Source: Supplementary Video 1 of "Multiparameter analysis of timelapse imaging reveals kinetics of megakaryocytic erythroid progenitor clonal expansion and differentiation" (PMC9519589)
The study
The authors film sorted primary human megakaryocytic-erythroid progenitors (MEPs) in a collagen-based semisolid colony-forming assay under a coverslip, track cells with the Baxter algorithm plus manual correction, and measure division, movement, death and fate.

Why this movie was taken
It is the representative example of the imaging and tracking method. Right: brightfield/DIC view overlaid with fluorescence from antibodies added to the living culture; green is CD41 (megakaryocyte marker), red is CD71 or CD235a (erythroid markers). False-coloured dots mark tracked cells and match the tree at left: blue, bipotent; green, megakaryocyte-destined; red, erythroid-destined; states are assigned from each cell's progeny. The tree's vertical axis is in frames; a horizontal black line appears to mark the current frame. Stated timing: every 2 h for the first 36 h, then every 10 min, within a 7-day culture; the methods start imaging 24 h after plating. No clock or scale bar is visible. Cytokine condition is not stated for this movie.

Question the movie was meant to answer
What do a single plated MEP and any descendants do over days in culture, and which lineage markers, if any, do they come to carry?

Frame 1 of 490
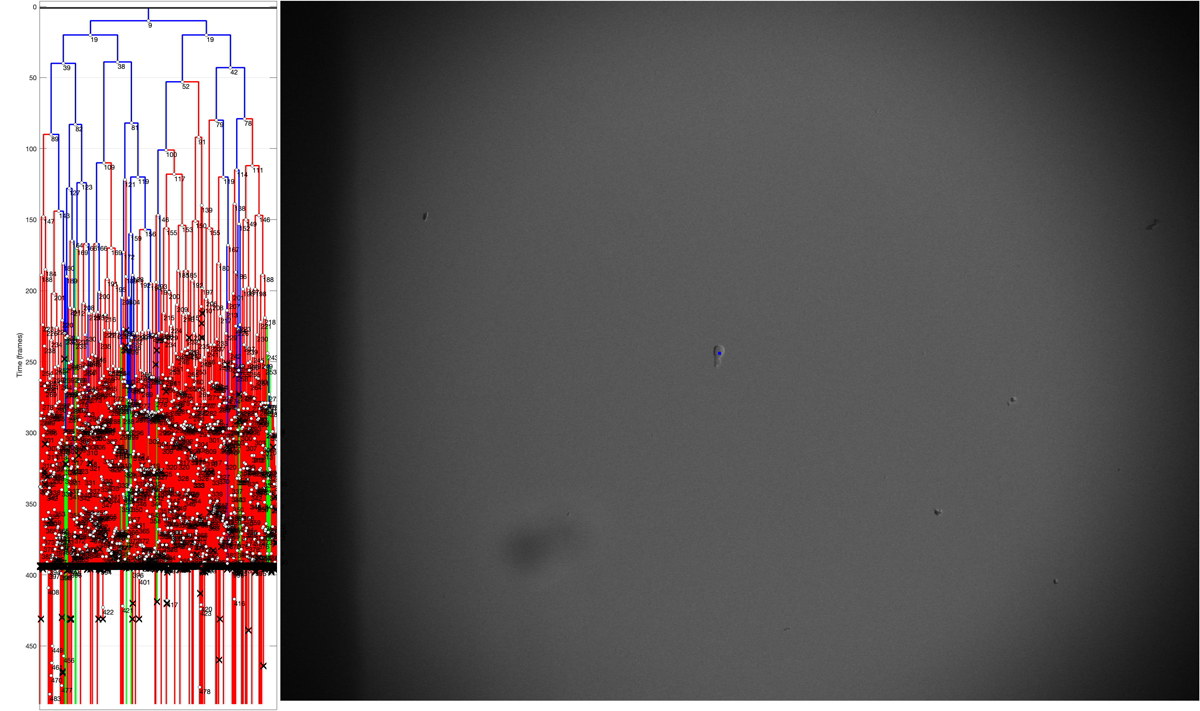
A megakaryocytic-erythroid progenitor (MEP) sits at a fork in human blood formation. Its descendants can become red-cell precursors, which divide many times and take up iron through the transferrin receptor CD71 before adding CD235a (glycophorin A). They can also become megakaryocytes, which carry the integrin subunit CD41 and, as known from other work, eventually stop dividing and grow large by endomitosis. Here a single founder is followed in a collagen gel so that its whole family can be traced, while antibodies report which surface proteins its members display. The experiment asks when fate narrows relative to division.

At this point, probably about a day after plating, the system is one undivided founder. The cell has a rounded body drawn out into a narrow tail, a polarity that resembles the trailing uropod of a crawling haematopoietic progenitor, so it is probably motile, though a single frame cannot show movement. It carries no visible CD41 or CD71/CD235a signal, consistent with an uncommitted cell, although faint expression could go undetected. Its bipotent tag is a verdict read back from its progeny, not a property measured now. The few smaller specks nearby are untracked and may be debris or dead cells.

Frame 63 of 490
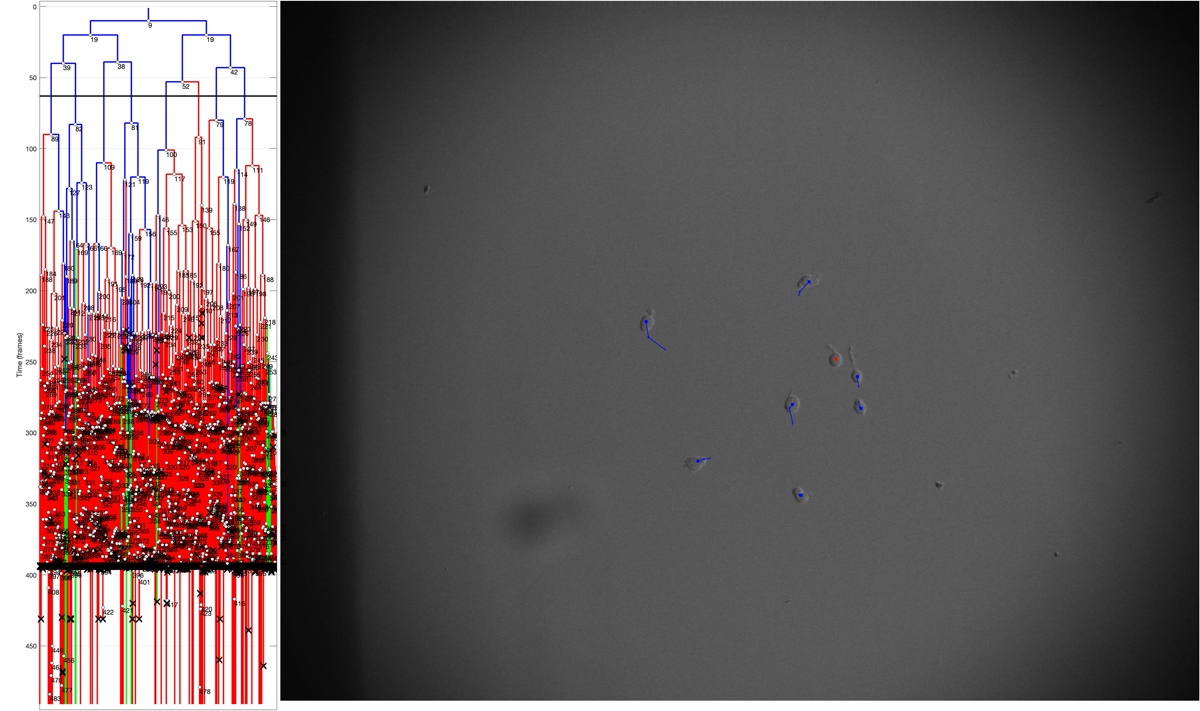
The founder has expanded through three rounds of division to eight cells, with no death in this family. Both daughters divided at nearly the same time, about frame 19, but the four granddaughters divided between about frames 38 and 52, so their cell cycles are already drifting apart. Taken literally, the stated 10 min interval would make the third cycle only a few hours long, implausibly fast for human progenitors, so I would not convert frames to hours.

Tailed bodies and displacement tracks now show that the cells crawl, probably by actomyosin contraction. Sisters begin to part within a frame or two of the first division and later disperse many cell lengths, so the gel does not confine them.

The last of these divisions, near frame 52, gave one bipotent and one erythroid-destined daughter. That could reflect unequal inheritance, later signals or chance among descendants. The erythroid tag is retrospective, and convincing CD41 or CD71/CD235a staining is not yet evident, so fate appears to diverge before detectable marker expression.

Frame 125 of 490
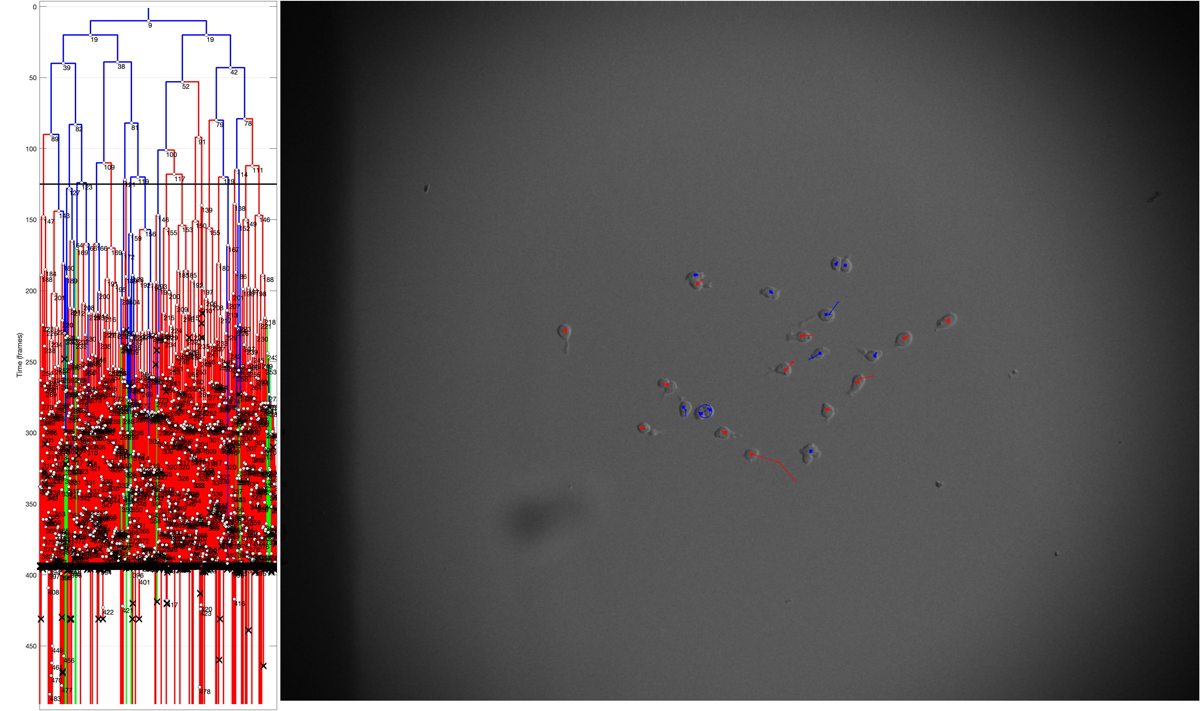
The family is still expanding exponentially while its members' options narrow. All eight cells divided between about frames 78 and 109, and seven descendants have since divided again, giving about 23 cells with no recorded death. The spread of fourth-round divisions, roughly 30 frames, is about double that of the third, so differences in cycle length are accumulating. Erythroid-destined cells do not yet divide consistently sooner than bipotent relatives.

Most bipotent mothers in the fourth round produced one bipotent and one erythroid-destined daughter, so about half the family is now erythroid-destined. This retains a bipotent reserve but does not prove asymmetric segregation; independent, probabilistic commitment could give the same pattern. No megakaryocyte-destined cell has emerged.

Both classes remain tailed, migratory and intermingled, which gives no hint of a local fate-inducing niche. Neither CD41 nor CD71/CD235a staining is convincing, so the assigned divergence still precedes detectable marker display.

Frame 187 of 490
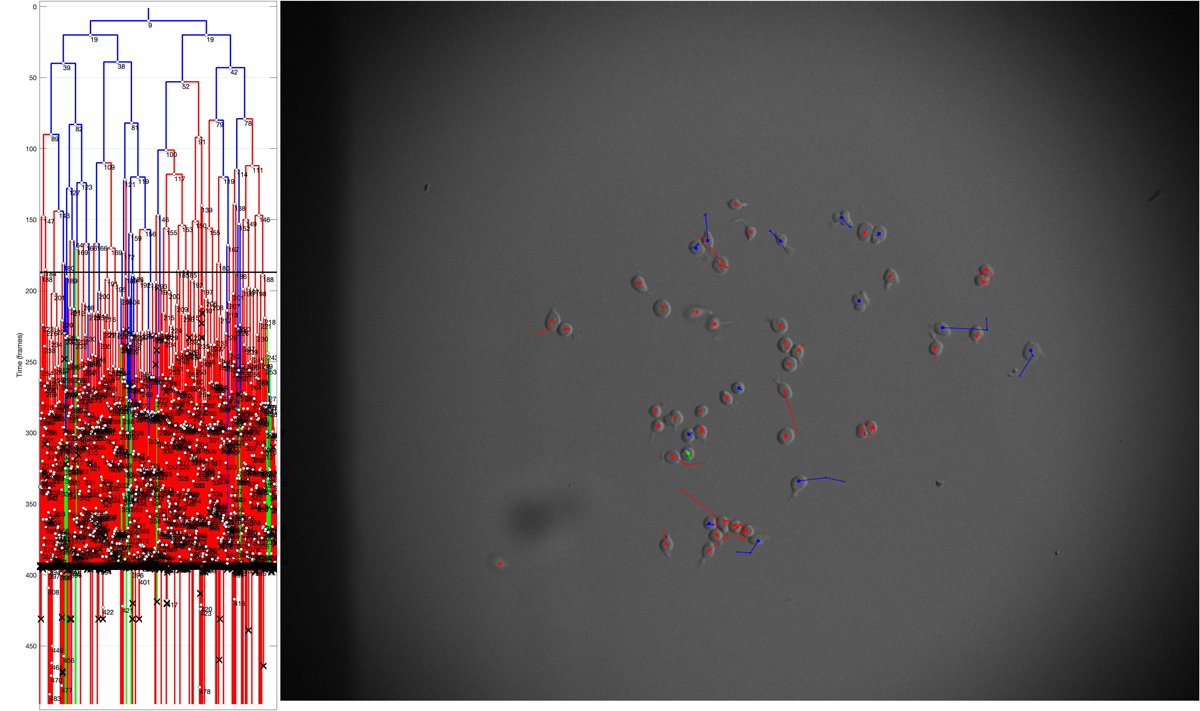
The family has roughly doubled again, to about 50 cells with no recorded death, but the growth is almost entirely erythroid-destined. That class has about tripled, from roughly 12 to 36, while bipotent cells have barely risen, from 11 to 13. Bipotent cells are thus mostly just replacing themselves while feeding the erythroid pool. Because the bipotent tag requires a later megakaryocyte descendant, lost or unexpressed potential would look the same.

The first megakaryocyte-destined cell has appeared, arising around frames 165–170. It lies among erythroid-destined and bipotent cells and is not yet visibly enlarged, so neither position nor size sets it apart. Convincing CD41 or CD71/CD235a signal is still absent.

Many cells remain tailed and mobile, yet small clusters are forming. At the colony's lower edge, one or two outlying cells have become a mixed-fate group of about eight, probably through local division with some immigration. Dispersal therefore seeds new foci rather than spreading the family evenly.

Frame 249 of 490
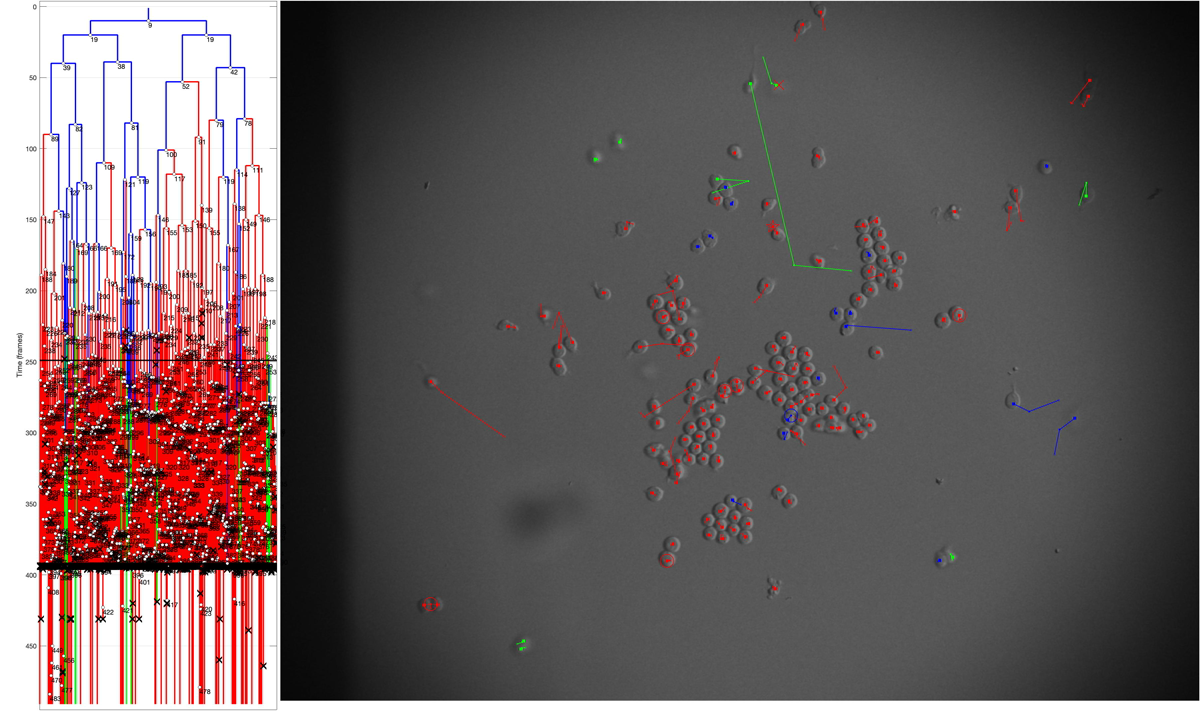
The family has nearly tripled to roughly 140 cells, and its three classes now differ in behaviour. Erythroid-destined cells, well over 100, pack into rounded, mostly tail-less patches. These patches grow by local division, and neighbours also draw in, as in the upper-right group between about frames 228 and 239. Commitment probably brings reduced crawling and stronger cell contact; the multiple foci resemble an erythroid burst.

Bipotent cells remain few, about 15, still mostly replacing themselves. Megakaryocyte-destined cells have risen from one to about nine, mainly outside the patches and often isolated, with some long tracks. Whether migration precedes commitment or follows it is unclear. None is obviously enlarged, and CD41 and CD71/CD235a staining remains unconvincing.

The first track-end crosses appear after about frame 215, consistent with death or tracking loss. The mixed lower-edge focus was less stable than I implied: it thinned before refilling, almost entirely with erythroid-destined cells.

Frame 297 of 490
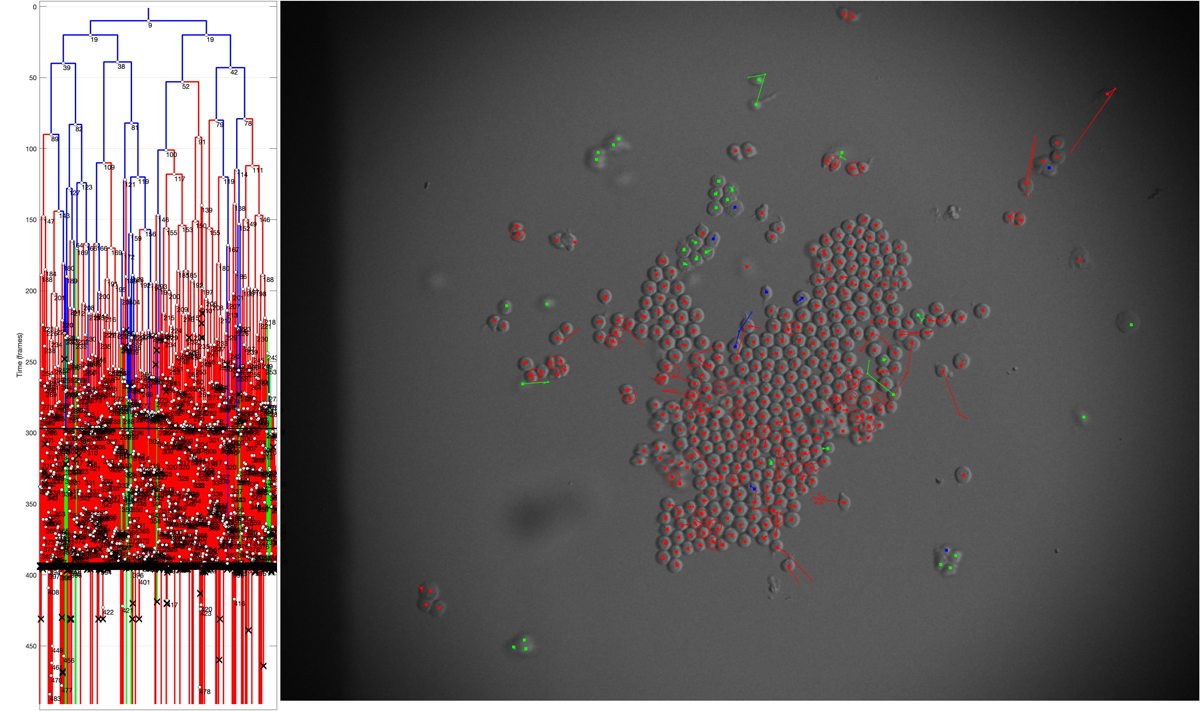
The family has roughly tripled, to about 400-430 cells, and its separate erythroid foci have become almost one sheet. The lower patch joins the central one first, the upper-right patch follows by about frame 281, and the left patch last, by frame 297. Division widens each patch while cells fill the gaps, so earlier dispersal and later regrowth together build the colony. Its near-hexagonal single layer suggests similarly sized, probably weakly adhesive cells, flattened into a plane by the coverslip.

Bipotent cells have dropped from about 15 to eight, so the reserve is no longer replacing itself. Megakaryocyte-destined cells have risen from nine to about 35. In the upper groups, mainly bipotent cells at frames 265–273 give way to mostly megakaryocyte-destined cells by 281, so relatives can commit side by side and apparently still divide, while a few lie within the erythroid sheet.

One megakaryocyte-destined cell far to the right behaves differently. It crawls with a tail until about frame 266, rounds up over 267–269, becomes two-lobed at 270 and is a single body again at 271. It then stays put and spreads to well over one and a half times the diameter of an erythroid cell. This looks like a mitosis whose cleavage failed, the first step expected of endomitosis, although the two-lobed shape lasts only one frame and no nuclei are seen. Neither lineage shows convincing marker staining.

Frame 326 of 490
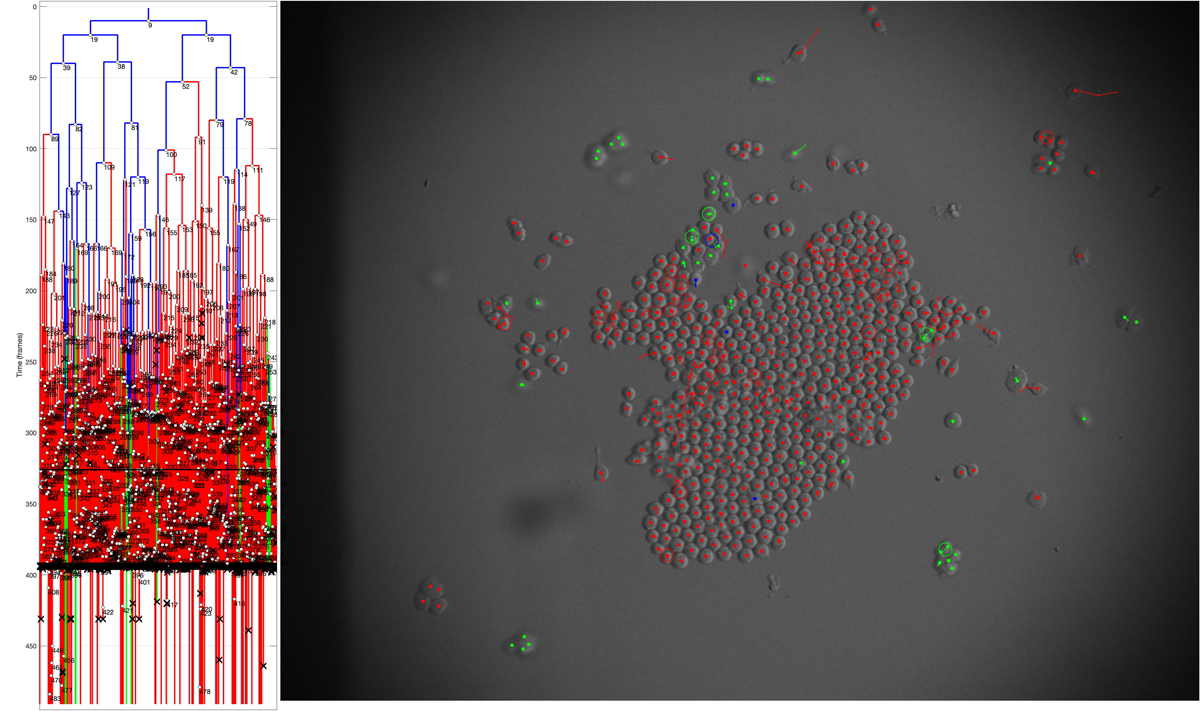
The erythroid-destined sheet is still proliferating, taking the whole family to about 550 cells, a slower rise than in the previous interval, and its left and upper lobes close much of the notch between them. Growth appears patchy: smaller, irregularly packed cells appear in one region after another, reaching the upper lobes by frame 326, while other areas stay hexagonal. Related neighbours are probably dividing close together in time, then growing and re-spacing, though crowding or slight overlap could contribute.

The bipotent reserve falls from eight to about five. The last bipotent cells in the lower-right cluster and the distant upper-right group are replaced by committed cells, although surviving ones near the notch still move.

Megakaryocyte-destined cells rise to about 45, and two are now plainly enlarged. One crawls into the space right of the sheet around frames 312–316 and rounds into a body clearly larger than nearby erythroid cells. The other is the far-right cell that failed to cleave near frame 270: it grows further until about 316, rounds up at 320–321 and is cleft into two tagged halves from 322 to 326. So commitment, enlargement and re-entry into mitosis coexist in one cell. Two others leave the sheet's right side between frames 297 and 307, so here the assigned commitment precedes departure; greater motility or weaker contact could explain it. CD41 and CD71/CD235a remain unconvincing.

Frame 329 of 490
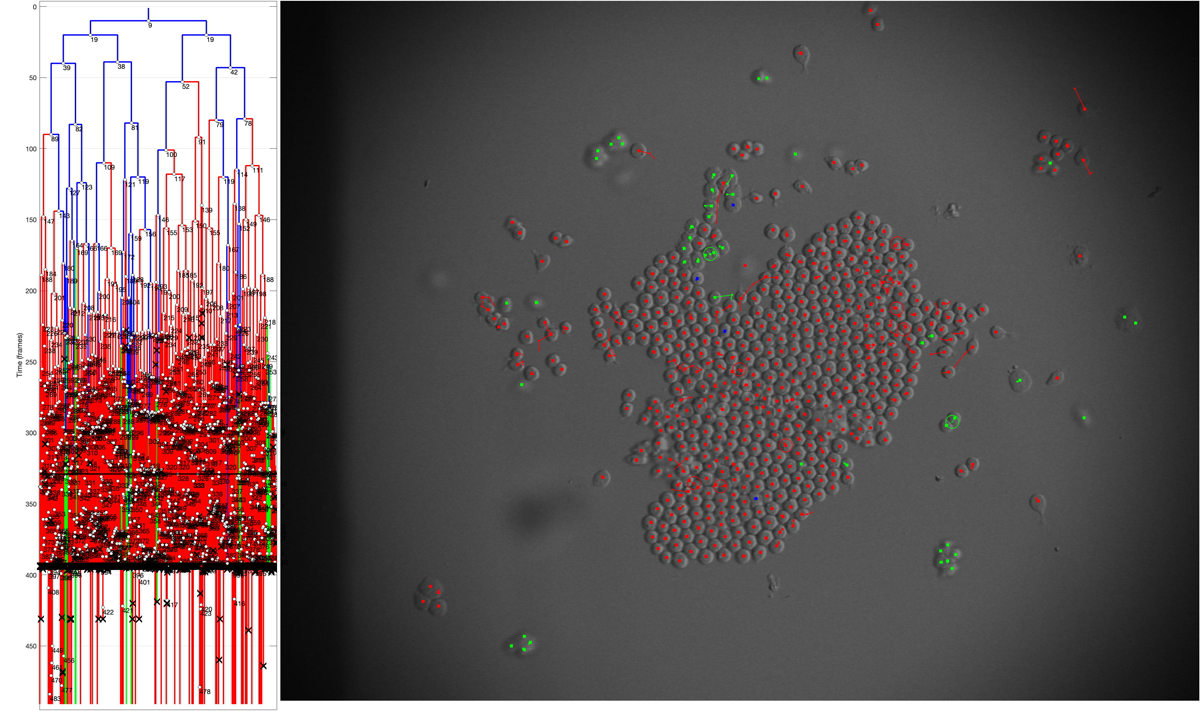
Megakaryocyte-destined cells are still entering mitosis, but not all of them finish it the same way. Just outside the right side of the sheet, one isolated round cell becomes a close, touching pair over frames 327–328, with a clear boundary between the two. Another cell at the sheet's right edge also gains a second tracked cell, and several divisions cluster in the upper group, taking this class to nearly 50. These cells are making separate daughters, so commitment has not ended their cell division.

The enlarged cell far to the right does the opposite. Its two tagged halves are still parted by a deep cleft at frame 327, but by 328–329 they flatten against each other and the cleft blurs. Either the daughters are simply pressing together or cleavage is being undone. In megakaryocytes in other work, furrow regression of this kind follows loss of RhoA activity at the contractile ring and produces polyploid cells (PMC3720647).

The bipotent reserve drops from five to about four. In the upper group, a bipotent cell reaches a tracked division at frame 326, and only committed cells remain in its place, probably one of each fate, but crowding makes the pairing uncertain. Erythroid-destined divisions continue in local clusters, supporting patchy synchrony among neighbours. CD41 and CD71/CD235a staining remains unconvincing.

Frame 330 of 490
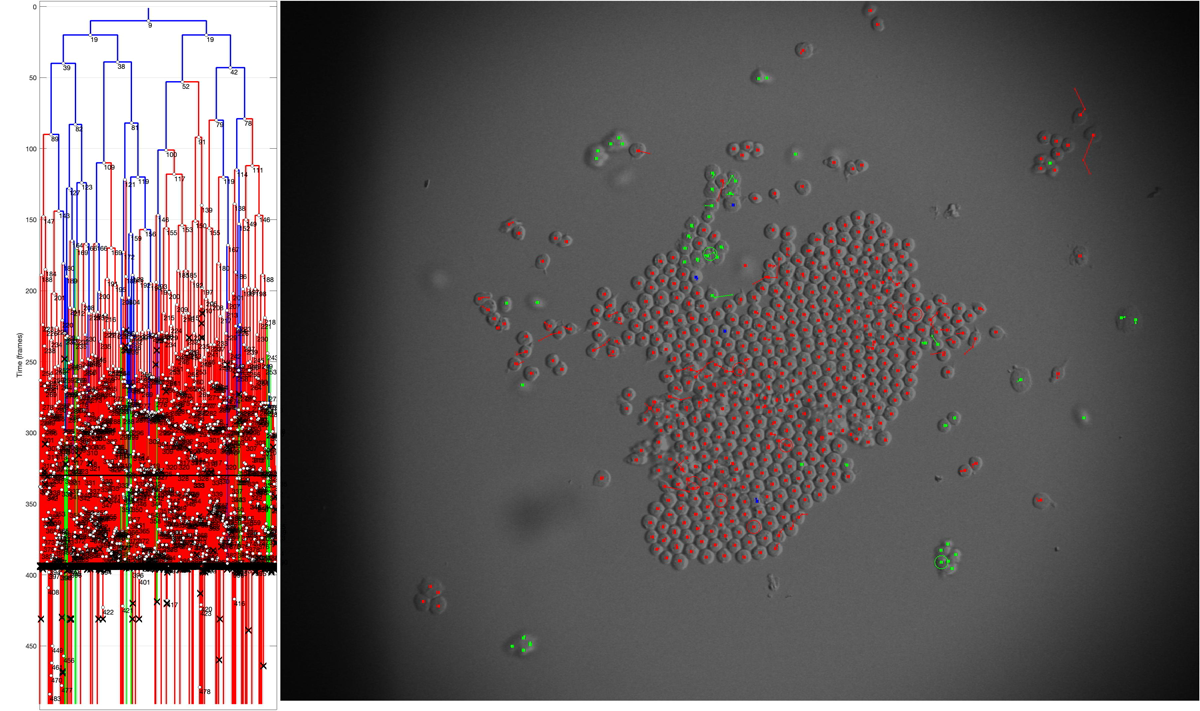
The committed family mainly rearranges over this single frame, and its crawling shows that erythroid commitment has not abolished motility. In the distant upper-right group, one erythroid-destined cell travels more than a cell diameter toward a second, which shifts only slightly, roughly halving the gap between them. To the left of the sheet, three erythroid-destined cells draw into contact, and a nearby lone cell swings its tail round to a new side, as a crawling cell repolarising its rear would. My earlier suggestion that commitment reduces crawling therefore applies better to packed cells; crowding and contact could be restraining the sheet rather than fate itself.

The newly formed megakaryocyte-destined pair right of the sheet remains two adjoining cells, consistent with completed division. The enlarged cell far to the right continues to differ: its two tagged halves now lie under nearly one outline with only a broken seam, which favours regression of the cleft over two daughters merely touching. The four bipotent cells persist. The sheet's outline and packing hardly change, and CD41 and CD71/CD235a staining remains unconvincing.

